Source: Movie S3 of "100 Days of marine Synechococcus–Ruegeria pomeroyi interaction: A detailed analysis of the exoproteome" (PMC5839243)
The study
The authors grow the marine heterotrophic bacterium Ruegeria pomeroyi DSS-3 with the cyanobacterium Synechococcus sp. WH7803 for 100 days, in enriched artificial seawater (ASW) or natural seawater, and analyse the proteins found outside the cells. They also film R. pomeroyi alone with different organic carbon sources.

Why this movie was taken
It belongs to the motility test. R. pomeroyi, a species that can make a flagellum, was grown in marine broth, washed, starved in seawater for 4 days, then mixed with ASW containing ammonium, vitamins and 0.02% (wt/vol) peptone and incubated for 4 h. A companion movie shows ASW with ammonium and vitamins only. Single grey-scale light-microscope view, 100x objective, concave slide, no fluorescent marker. The methods describe 10 s recordings of fields with about 60 cells; no clock or scale bar is shown. The paper does not identify the large dark object at the right edge.

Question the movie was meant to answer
How do the cells behave in this medium, and does any movement go beyond passive jitter or drift?

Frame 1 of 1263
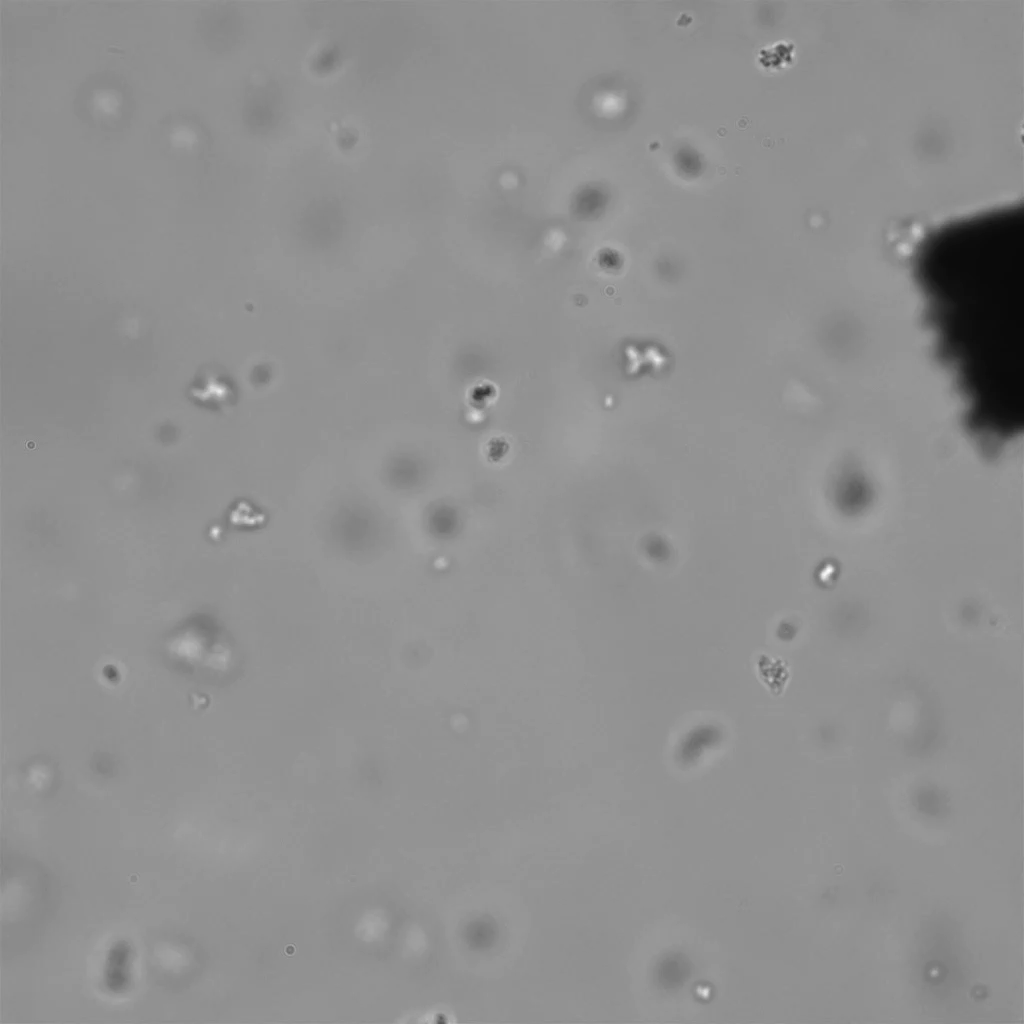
Ruegeria pomeroyi DSS-3 is a marine roseobacter that lives on organic matter released by phytoplankton, taking up peptides and amino acids with a large set of transporters. It can build a flagellum, a rotary motor driven by ion flow across the membrane, but building and running it is costly. Roseobacters in general often switch between swimming singly and sticking together or to surfaces. Here the cells have starved for four days, then had four hours with peptone, so the test is whether this food supports swimming.

At the start, the population is mixed: compact clumps of several to perhaps a dozen or more cell-sized units, as in the granular cluster in the close-up, lie among small single bodies, probably lone cells. The clumps suggest cell-to-cell adhesion, though incomplete dispersal after washing could also explain them. Many more bodies are blurred because they hang at other depths; focus also makes some look bright and others dark, so this contrast does not distinguish live from dead cells.

One frame cannot show motility, and flagella are too thin to see here. Brownian motion should jiggle small cells randomly and large clumps less, while drift would carry neighbours together. Swimming should appear as fast, persistent paths independent of neighbours.

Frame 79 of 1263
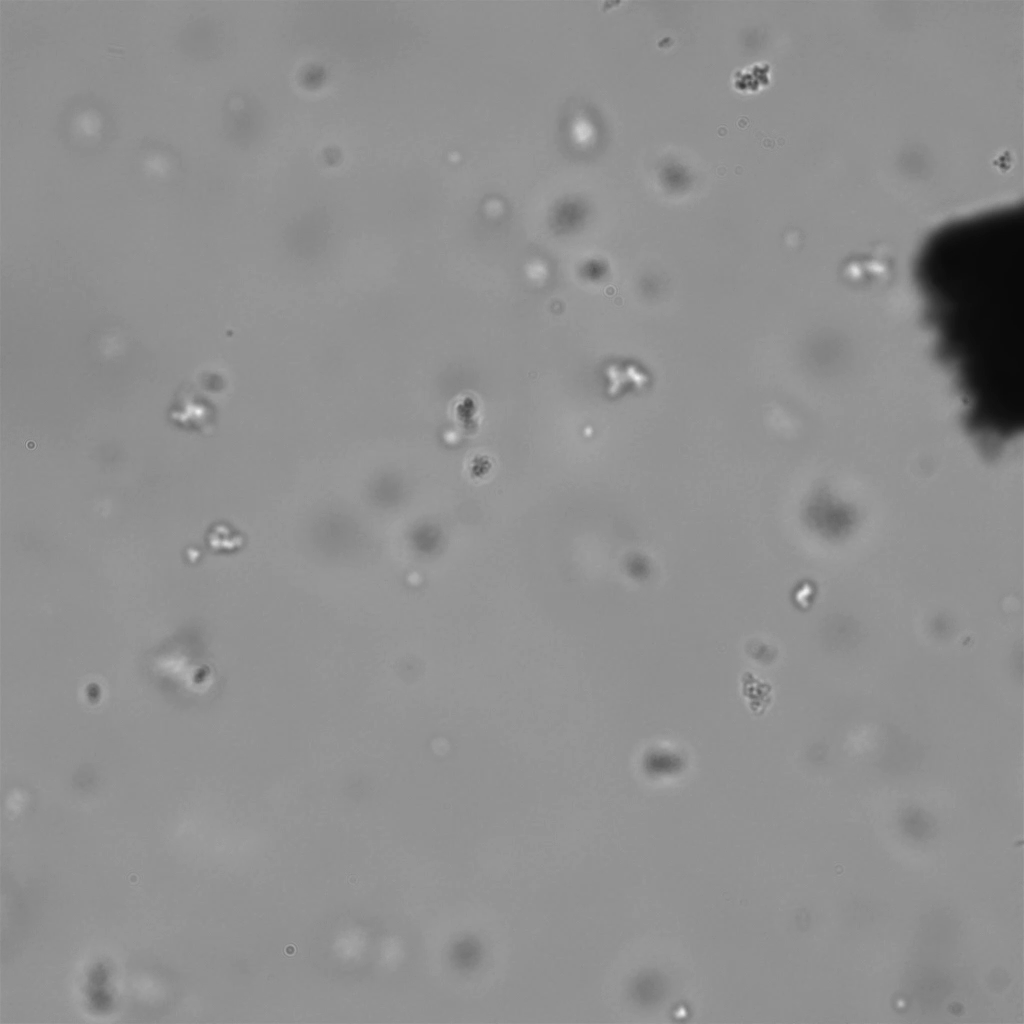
Most *R. pomeroyi* cells and clumps are being carried passively, but a minority of small bodies move in ways that suggest swimming. Clumps, and most lone bodies at several depths, shift together in one direction while the large dark object stays put, so the fluid is flowing. Several clumps turn as they drift without coming apart, so their cells seem firmly attached; weak shear or rotational Brownian motion could turn them.

Against this flow, a small bright body in the upper left travels steadily toward the centre, opposite to the sideways component of the drift. A small dark body above the central clumps moves several times faster than its neighbours over the first frames, then is lost, probably by leaving focus. Random jitter should not give such sustained steps, so flagellar propulsion is the likeliest cause, though the flagella themselves remain unseen. A small two-lobed body also moves against the drift beside a blurred clump, less decisively.

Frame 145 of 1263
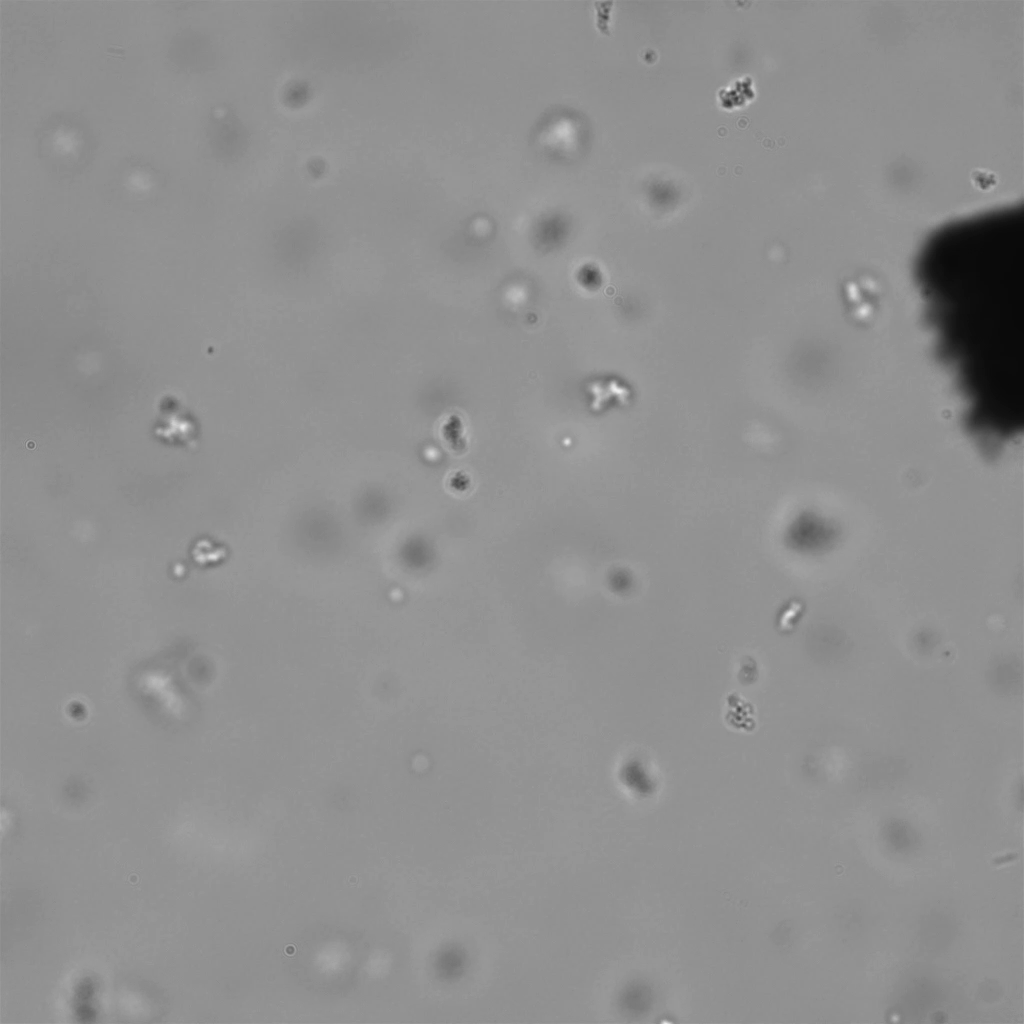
Passive transport still dominates this *R. pomeroyi* population. Clumps and nearly all in-focus single bodies, including a rod-shaped one entering beside the lower right clumps, shift together by similar amounts, as expected for cells carried by flow. Size makes little difference, so most lone cells show no sign of propelling themselves. A few tiny rings stay fixed and are probably marks on the glass or optics, not attached cells.

The likely exception is the small bright body tracked earlier. It keeps heading toward the centre against the sideways drift, then fades near a blurred neighbour. Continued travel strengthens the case for flagellar swimming, though the loss of focus ends the track.

Several clumps turn yet remain whole, supporting firm adhesion. On the left, a dark, slightly blurred body that began well apart from a bright clump slides across the clump's upper edge, outpacing it sideways two- to threefold, so it is probably passing at another depth and is not one of the clump's cells. The two-lobed body I listed as possibly moving against the flow also shifts around its neighbouring clump, so it may be attached and turning with it; I would now count it as weak evidence for swimming.

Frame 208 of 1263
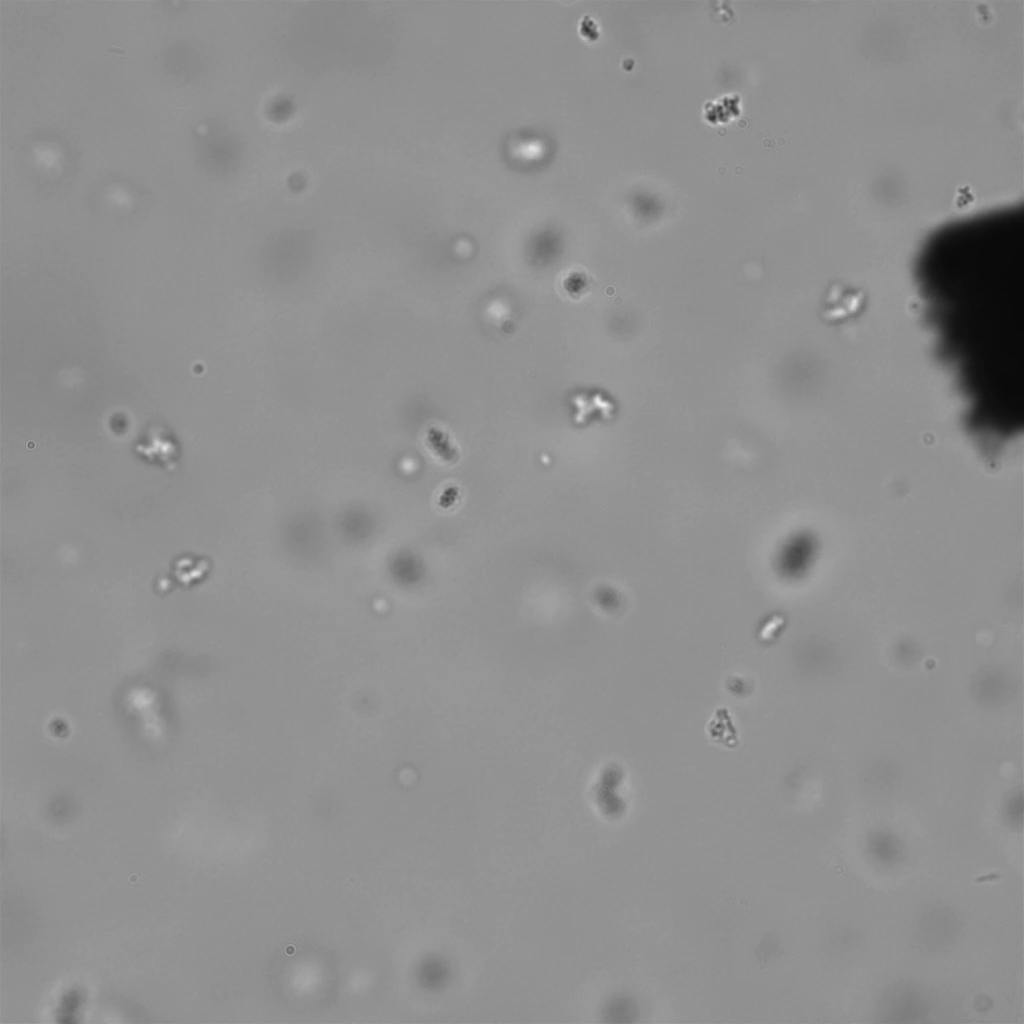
Flow still carries most of the *R. pomeroyi* population, and I see no body moving clearly against it in this interval. The event that stands out is on the left, where the dark, slightly blurred body pulls away from the clump it was crossing. It steadily opens a gap, travelling about three times as far sideways as the clump, in the same direction as the drift. It had approached from the clump's other side at much the same pace, so it was probably never attached and merely passed at another depth. Slow swimming could explain this steady overtaking; a faster fluid layer remains possible, so it is only suggestive of motility.

Small lone bodies differ modestly in their steps, as Brownian motion would predict. Several clumps, including the elongated ones near the centre and lower right, turn without breaking up, so adhesion generally holds under this weak flow. If swimming occurs with peptone, only a few visible cells show it here.

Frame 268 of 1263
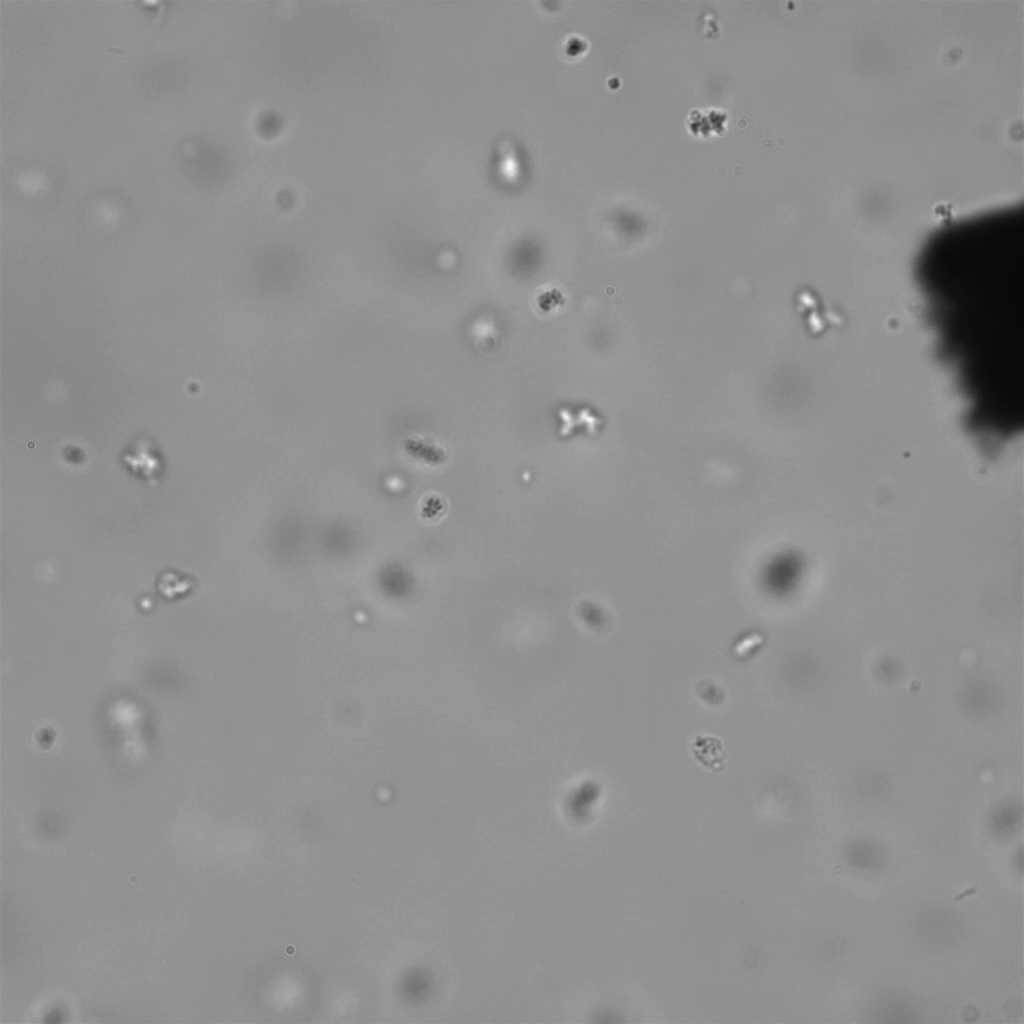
Flow still carries most of the *R. pomeroyi* population, but the dark body that passed across the clump on the left keeps outpacing everything around it. It moves about three times as far sideways as that clump, in much the same direction, and the gap widens steadily. This persistence over several intervals makes random jitter an unlikely cause. No other nearby body, sharp or blurred, matches it, which also weakens the case for a faster fluid layer. Slow swimming is now more plausible, though travel along the flow cannot prove it.

The slender rod at lower right shows the passive case: it swings to a new angle yet advances no farther than neighbouring bodies. The elongated central clump also turns, and the bright clump near the dark object rotates to show separate lobes, without either dispersing. A satellite body on the left stays near its clump, suggesting attachment or simply shared drift. Most cells therefore show no detectable self-propulsion here, even with peptone.

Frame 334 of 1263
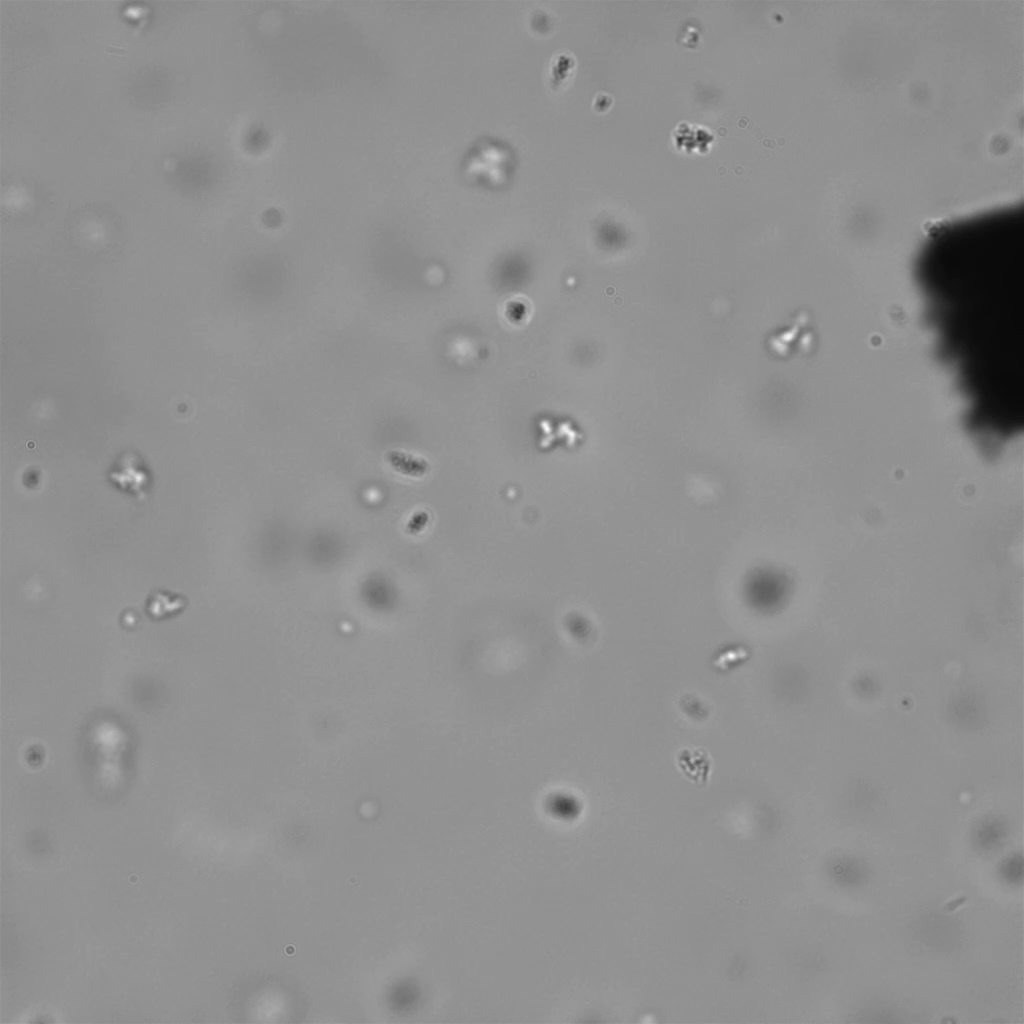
One small *R. pomeroyi*-sized body now gives the clearest sign of swimming so far. It comes into view below and to the right of the bright branched central clump, then crosses toward the elongated clumps at centre left, at roughly ten times the speed of its neighbours. It also climbs slightly while everything around it sinks with the flow, so a faster layer of the same drift would not explain it. Its look passes from bright to dark to a faint ring, probably as it changes depth. Flagellar propulsion is the likeliest cause.

A second small body, beside the compact clump above centre, sharpens into focus while moving against the downward drift. It is slower, so only a suggestive case. A third, near the lower edge, runs out of view about seven times as fast as its neighbours, but broadly with the flow, so it too is only suggestive. The dark body that passed the clump on the left still outpaces it more than twofold sideways.

Clumps, lone bodies and the slender rod otherwise ride the flow. Several clumps turn to reveal new lobes yet stay whole, so swimming remains confined to a small minority.

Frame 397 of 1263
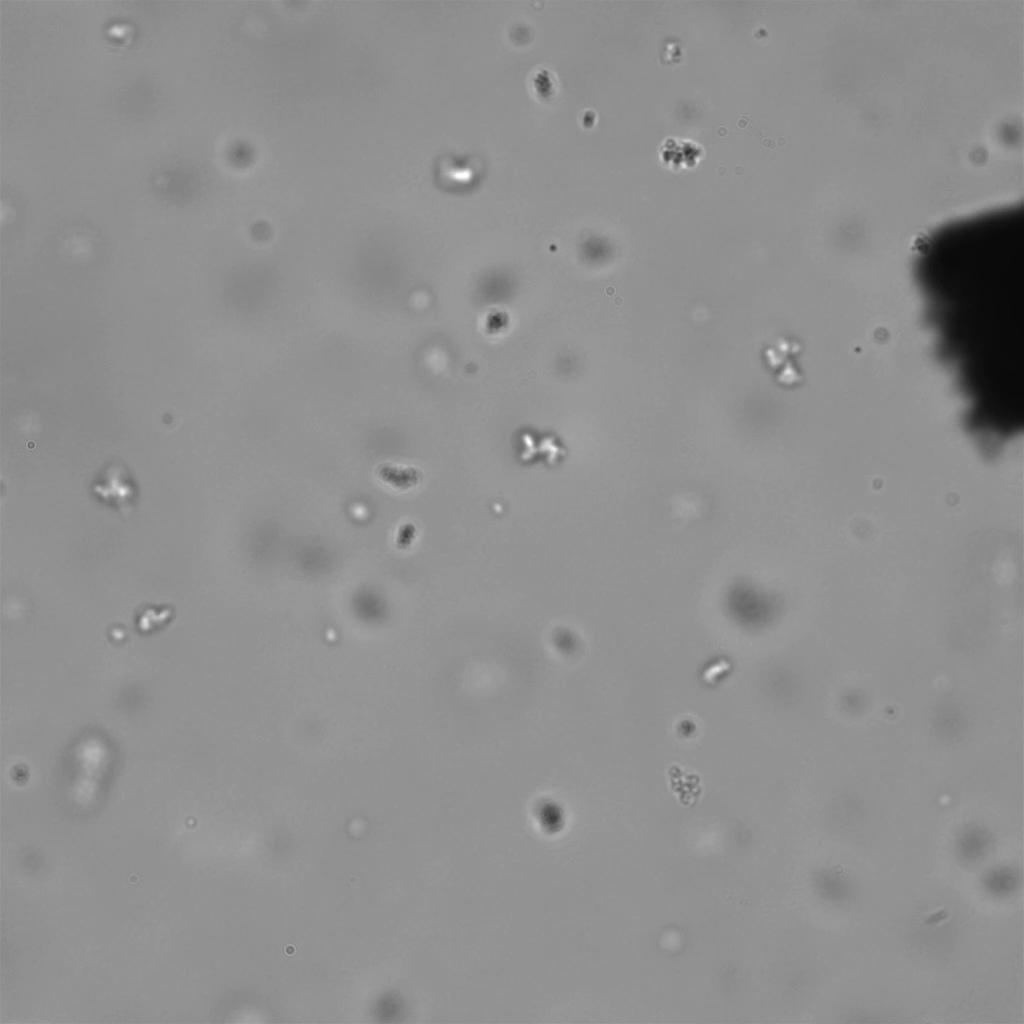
Three small bodies now add to the evidence that a few *R. pomeroyi* cells swim. The body above centre, which I called only suggestive, keeps climbing at a fairly even pace while its neighbours sink. It shares their sideways drift and turns from bright to dark, probably by changing depth. Another enters at the lower edge and rises toward the lower clumps while moving sideways toward the dark object's side, against both components of the flow and four to five times faster than its neighbours. At lower left a third comes into view and climbs about nine times as fast as the drift, changing from bright to dark as it crosses focus. Neither drift nor random jitter explains such persistence, so flagellar propulsion is likely.

The dark body that passed the left clump still outpaces it, by about twofold, as it reaches the left edge. Most cells remain passive: the slender rod rides the flow, and a clump slides out along the edge of the dark object. That object has the same fixed outline in the companion recording of another sample, so it is probably part of the optics and not a surface for attachment. The bright clump nearby opens its lobes to view by turning, without shedding cells.

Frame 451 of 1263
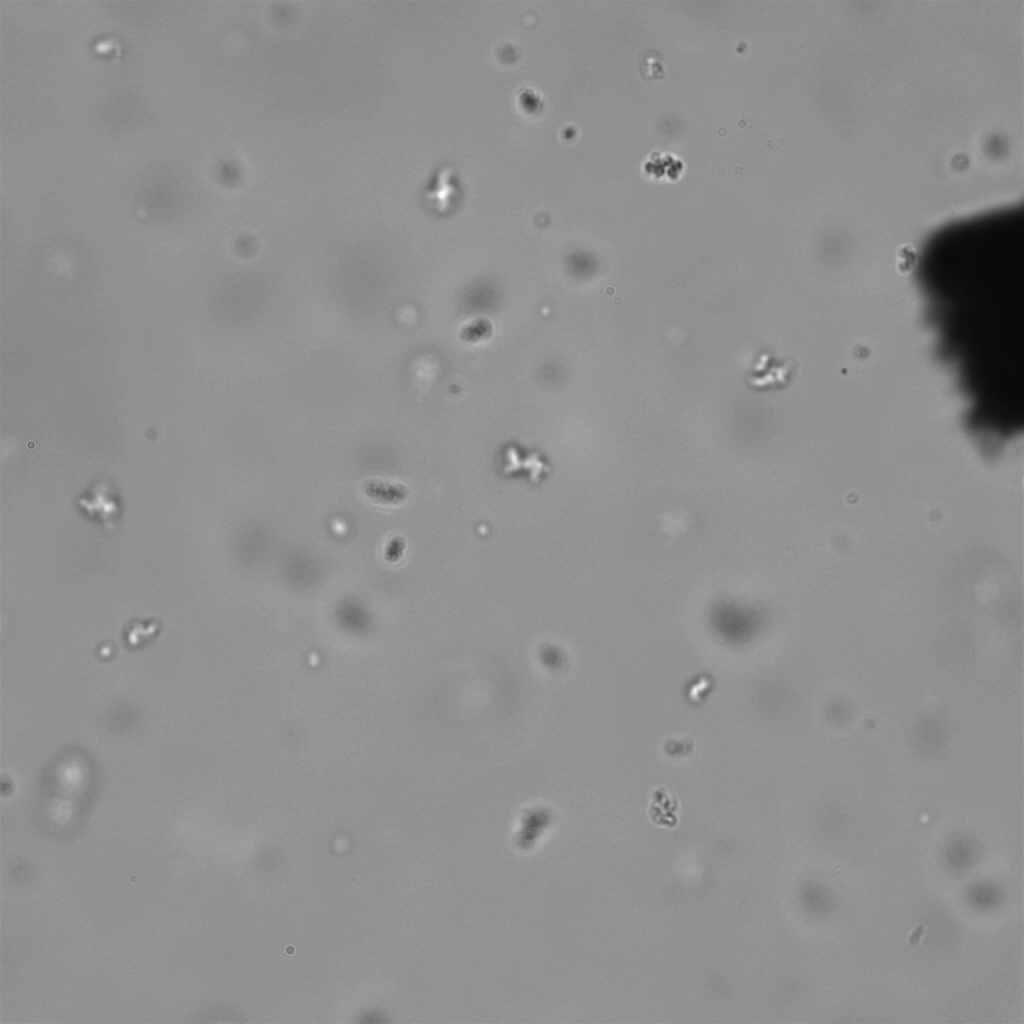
At least four small *R. pomeroyi* bodies now move as swimmers would, while the rest ride the flow. The lower-left body keeps rising, against both components of the drift and about nine times as fast as its neighbours, until it fades from focus; its steady climb makes it one of the strongest cases so far. The body that entered at the lower edge also keeps climbing past the lower clumps, against the flow but more slowly, and it begins to blur. The small body above centre climbs as well, sharing the sideways drift and turning from a dark dot to a faint ring, probably through a change of depth.

Late in the interval another small body becomes visible beside the blurred body just below that climber and heads down and sideways, several times faster than its neighbours. It travels roughly with the drift but outruns every nearby body, so swimming is likelier than a faster fluid layer.

The slender rod again swings round without gaining on its neighbours, so turning alone is not propulsion. The clump beside the dark object drifts clear of its outline. Other clumps roll to expose elongated or lobed sides, with no clear shedding of cells.

